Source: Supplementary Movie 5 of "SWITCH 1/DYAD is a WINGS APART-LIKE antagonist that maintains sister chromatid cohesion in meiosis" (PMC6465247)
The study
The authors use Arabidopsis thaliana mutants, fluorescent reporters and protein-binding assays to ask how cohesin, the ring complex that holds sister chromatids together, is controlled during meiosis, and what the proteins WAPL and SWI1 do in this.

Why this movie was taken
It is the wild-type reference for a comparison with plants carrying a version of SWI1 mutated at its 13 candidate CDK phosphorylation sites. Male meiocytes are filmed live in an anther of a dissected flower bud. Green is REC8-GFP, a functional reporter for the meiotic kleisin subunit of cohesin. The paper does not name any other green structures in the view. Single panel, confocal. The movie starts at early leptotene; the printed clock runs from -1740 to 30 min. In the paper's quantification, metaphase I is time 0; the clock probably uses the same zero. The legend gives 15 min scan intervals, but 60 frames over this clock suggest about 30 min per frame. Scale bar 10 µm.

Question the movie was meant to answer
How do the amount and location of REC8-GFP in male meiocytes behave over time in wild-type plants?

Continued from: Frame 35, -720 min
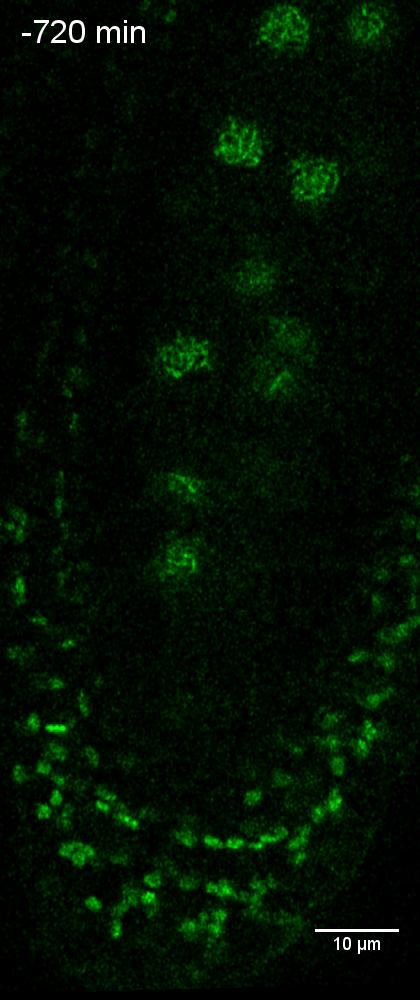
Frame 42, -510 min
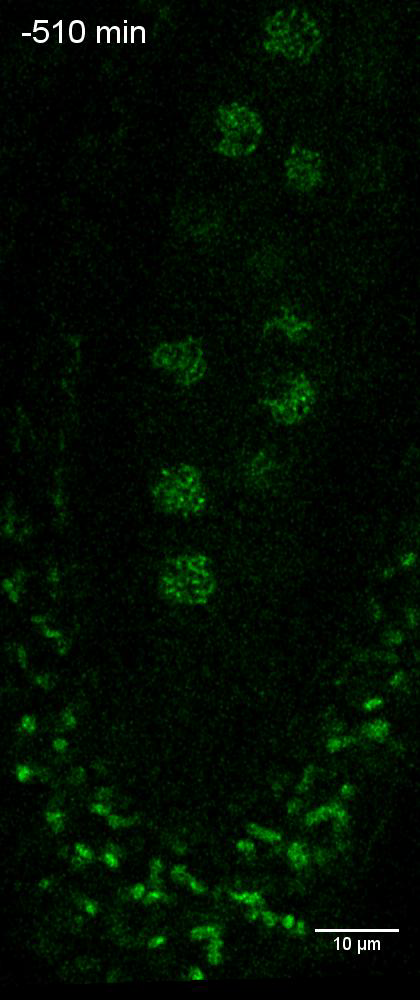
The meiocytes have probably reached pachytene, keeping REC8 on chromosome axes that stay threaded while its amount continues to fall slowly. The best-focused nuclei lose about another fifth between -720 and -510 min, with a partial recovery around -600 min that is probably focal, and by -510 min hold roughly half of the level they kept before about -1000 min. The wall-cell plastids stay bright. Gradual opening of rings by WAPL is a likely cause, with bleaching a possible contributor.

The right mid-column nucleus, one short strand at -720 min, is a bright, threaded body by -690 min, confirming that most of its fading was focal. It weakens at -660 min, then returns with threads. The lowest nucleus, weak or blurred for most of the interval, ends as a round disc of short, curved threads between clear dark gaps. Such threads fit compacted, perhaps synapsed axes, though REC8 cannot show synapsis.

The column has lengthened slightly, the upper nuclei shifting up and the lowest down, probably through growth of the anther lobe.

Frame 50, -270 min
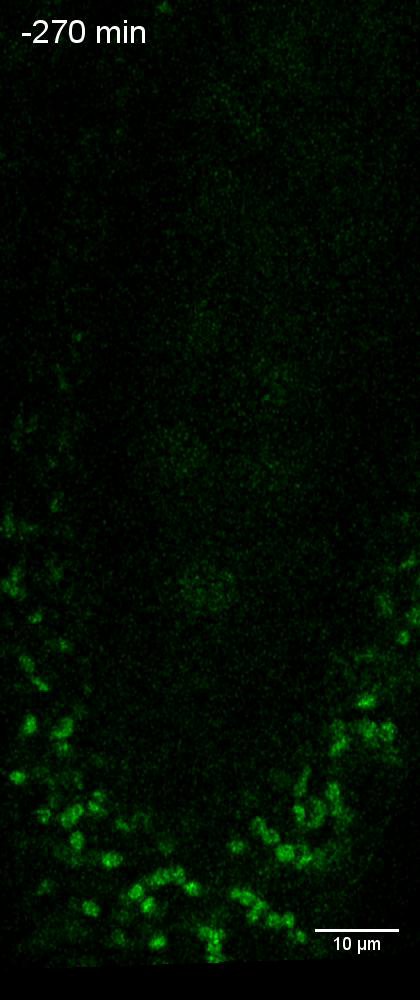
The meiocytes now lose REC8 faster and shed most of what remained, probably from late pachytene toward diplotene or diakinesis. The slow decline since about -900 min steepens: the best-focused nuclei fall by about three-quarters in the four hours to -270 min. The right mid-column nucleus is still brightly threaded at -480 min and fairly bright at -420 min, then becomes a pale disc of fine strands by -390 min and is barely visible by -270 min. The upper nuclei fade somewhat earlier, and by -270 min no meiocyte remains bright.

This decline is shared and sustained. Several nuclei stay round and close to full width while dimming, so they are still in section, and the plastids stay bright. Bleaching is unlikely to dominate, because meiocytes lacking both WAPL genes, filmed the same way with scans every 30 min, keep clear REC8 threads until just before metaphase I.

WAPL opening cohesin rings as SWI1 protection ends is the likely cause: in fixed cells much REC8 leaves wild-type chromosomes in diplotene and diakinesis but stays when WAPL is absent (PMC4102442). Separase is unlikely this long before metaphase I. Enough cohesin, below detection here, presumably remains to hold sisters together.

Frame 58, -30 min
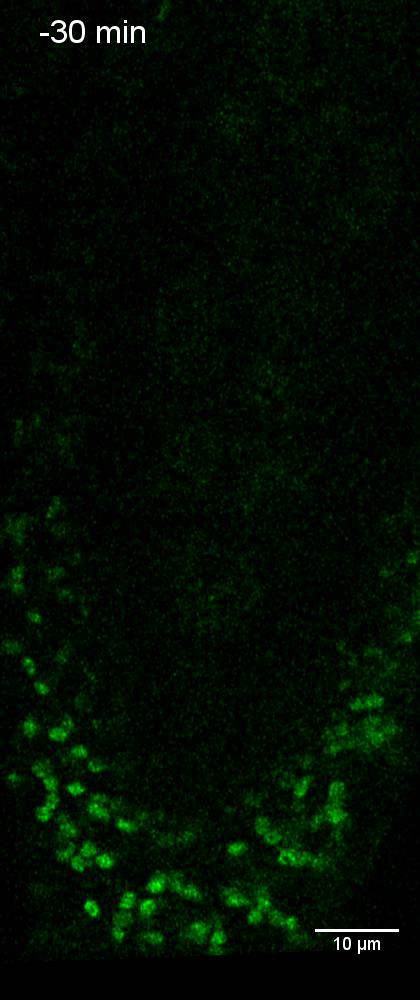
The meiocytes complete most of their prophase REC8 loss, ending near the detection limit as they approach metaphase I, if the clock's zero marks that stage. The pale nuclear discs still seen at -270 min, clearest in the lowest meiocyte, weaken through -240 and -180 min, and from about -150 min most cells have no reliable outline. The right mid-column meiocyte is the exception: a faint nuclear signal stays above the surrounding haze at every scan to -30 min, without resolved threads. In other work, threads also become unrecognisable in late prophase while a faint diffuse REC8 signal persists (PMC6559805). Most of the fall came before this interval, so this is its slow tail and still precedes separase's expected action at anaphase I.

By -60 and -30 min the right mid-column cell shows a small cluster of grains, with weaker ones in a few others. Residual REC8 on condensing bivalents could look like this, but neither centromeric cohesin nor nuclear envelope breakdown can be shown. Some cohesin must normally remain, since arm cohesion beyond the crossovers holds bivalents together until anaphase I.

The wall-cell plastids stay bright and rearrange, so the tissue is still being imaged, though some GFP bleaching remains possible.

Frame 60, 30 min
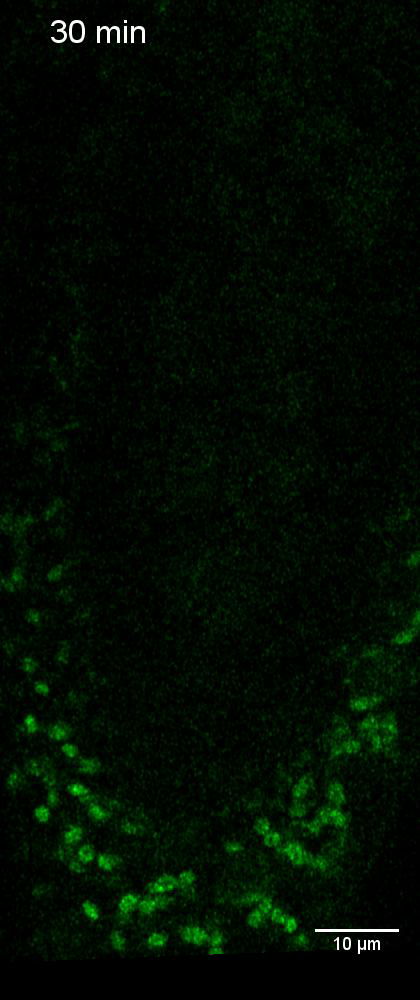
The meiocytes probably pass through metaphase I and into anaphase I, losing the last detectable REC8 from their chromosomes. At 0 min, five cells, from above the mid-column pair down to the lowest meiocyte, show compact REC8 patches, mostly about 3-4 µm across and one of them bar-like, far smaller than the earlier nuclei. Residual cohesin on condensed bivalents gathered at the metaphase plate would look like this. Compaction concentrates the signal, so it need not mean new REC8. The right mid-column patch lies close to its grains at -30 min, so those were probably real REC8 rather than noise.

By 30 min all these patches are gone, while the wall-cell plastids persist. Such rapid, shared loss fits separase cleaving arm REC8 so that homologues can separate, unlike the slow, probably WAPL-dependent prophase loss. The patches appear in only one scan, but a focal accident is unlikely to be the whole cause: the other wild-type recording shows the same patches at 0 min and not 30 min before or after, and in other work small REC8 dots on condensed chromosomes almost vanish at the onset of anaphase I (PMC6559805). Chromosome separation itself is not visible. Centromeric REC8 should persist until meiosis II, but is not detectable here.

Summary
In wild-type male meiocytes, REC8 cohesin holds sister chromatids together and helps build the chromosome axes. Between -1740 and -1500 min the nuclear REC8 signal about doubles, while the nucleolus goes from central to peripheral and the REC8-filled chromatin narrows from about 7 to 6 µm. Accumulation and compaction probably both contribute. The signal then stays near its maximum until about -1000 min, first as a fine mesh. From about -1020 min REC8 resolves into short strands, and by -810 min into clear threads. This fits chromatin condensing along axes through zygotene, although stages are inferred without a synapsis marker. REC8 begins to fall around -900 min, is down to about 60% by -720 min and half by -510 min, then drops steeply between about -480 and -270 min, nearing the detection limit by -150 min. Known biology points to WAPL opening cohesin rings as SWI1 protection ends (WAPL: PMC4102442), but this movie does not test either protein. At 0 min, compact REC8 patches in five cells fit bivalents at metaphase I. They are gone by 30 min, as expected if separase cleaves arm REC8.

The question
The movie largely answers this. REC8-GFP is nuclear throughout prophase. Its concentration rises (-1740 to -1500 min), holds (to about -1000 min), declines slowly as it becomes thread-like (about -900 to -480 min), and falls strongly in all visible meiocytes hours before metaphase I (-480 to -270 min). Patchy, reversible dimming on top of this is focal. The final loss rests on patches in one scan, but the other wild-type recording shows the same patches at 0 min only. Total amounts cannot be measured because nuclei drift through one optical section and bound and free REC8 look alike. Bleaching is not controlled within this movie, but the wapl1 wapl2 recording keeps REC8 threads until just before metaphase I, so bleaching is unlikely to explain the loss. Centromeric REC8 is not resolved, and this movie alone cannot assign the loss to WAPL, SWI1 or separase.

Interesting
First, meiocyte nucleoli go from central to peripheral between about -1590 and -1500 min, just as the REC8 signal rises fastest and before threads appear. Chromatin compaction that displaces the nucleolus could link the two, preparing chromosomes for pairing. I am confident of the timing, less of the cause; z-stacks with nucleolar, chromatin and nuclear envelope markers would separate compaction from new REC8.

Second, nuclear gaps and threads change direction between scans, notably in the right mid-column meiocyte from about -1290 to -900 min. In other Arabidopsis work, SUN-dependent chromosome movements start at zygotene and occur without nuclear rotation (PMC11252379), so chromosomes moving past the nucleolus is the likelier reading for the later changes; section tilt could explain some of the earlier ones. Confidence is moderate to low at 30 min sampling; fast 3D imaging of telomeres and nucleolus in wild type and sun1 sun2 mutants would test it.

Third, meiocytes lose REC8 nearly together, the upper ones slightly earlier, and the loss is slow for about seven hours before it speeds up. Cytoplasmic channels known to connect meiocytes could share a cell-cycle signal, and rising CDK activity could end SWI1 protection in the fast phase. Confidence is good for the two-phase decline, low for the gradient and the cause. Whole-lobe stacks with a CDK activity reporter, and mutants with altered callose or channels, could test it.

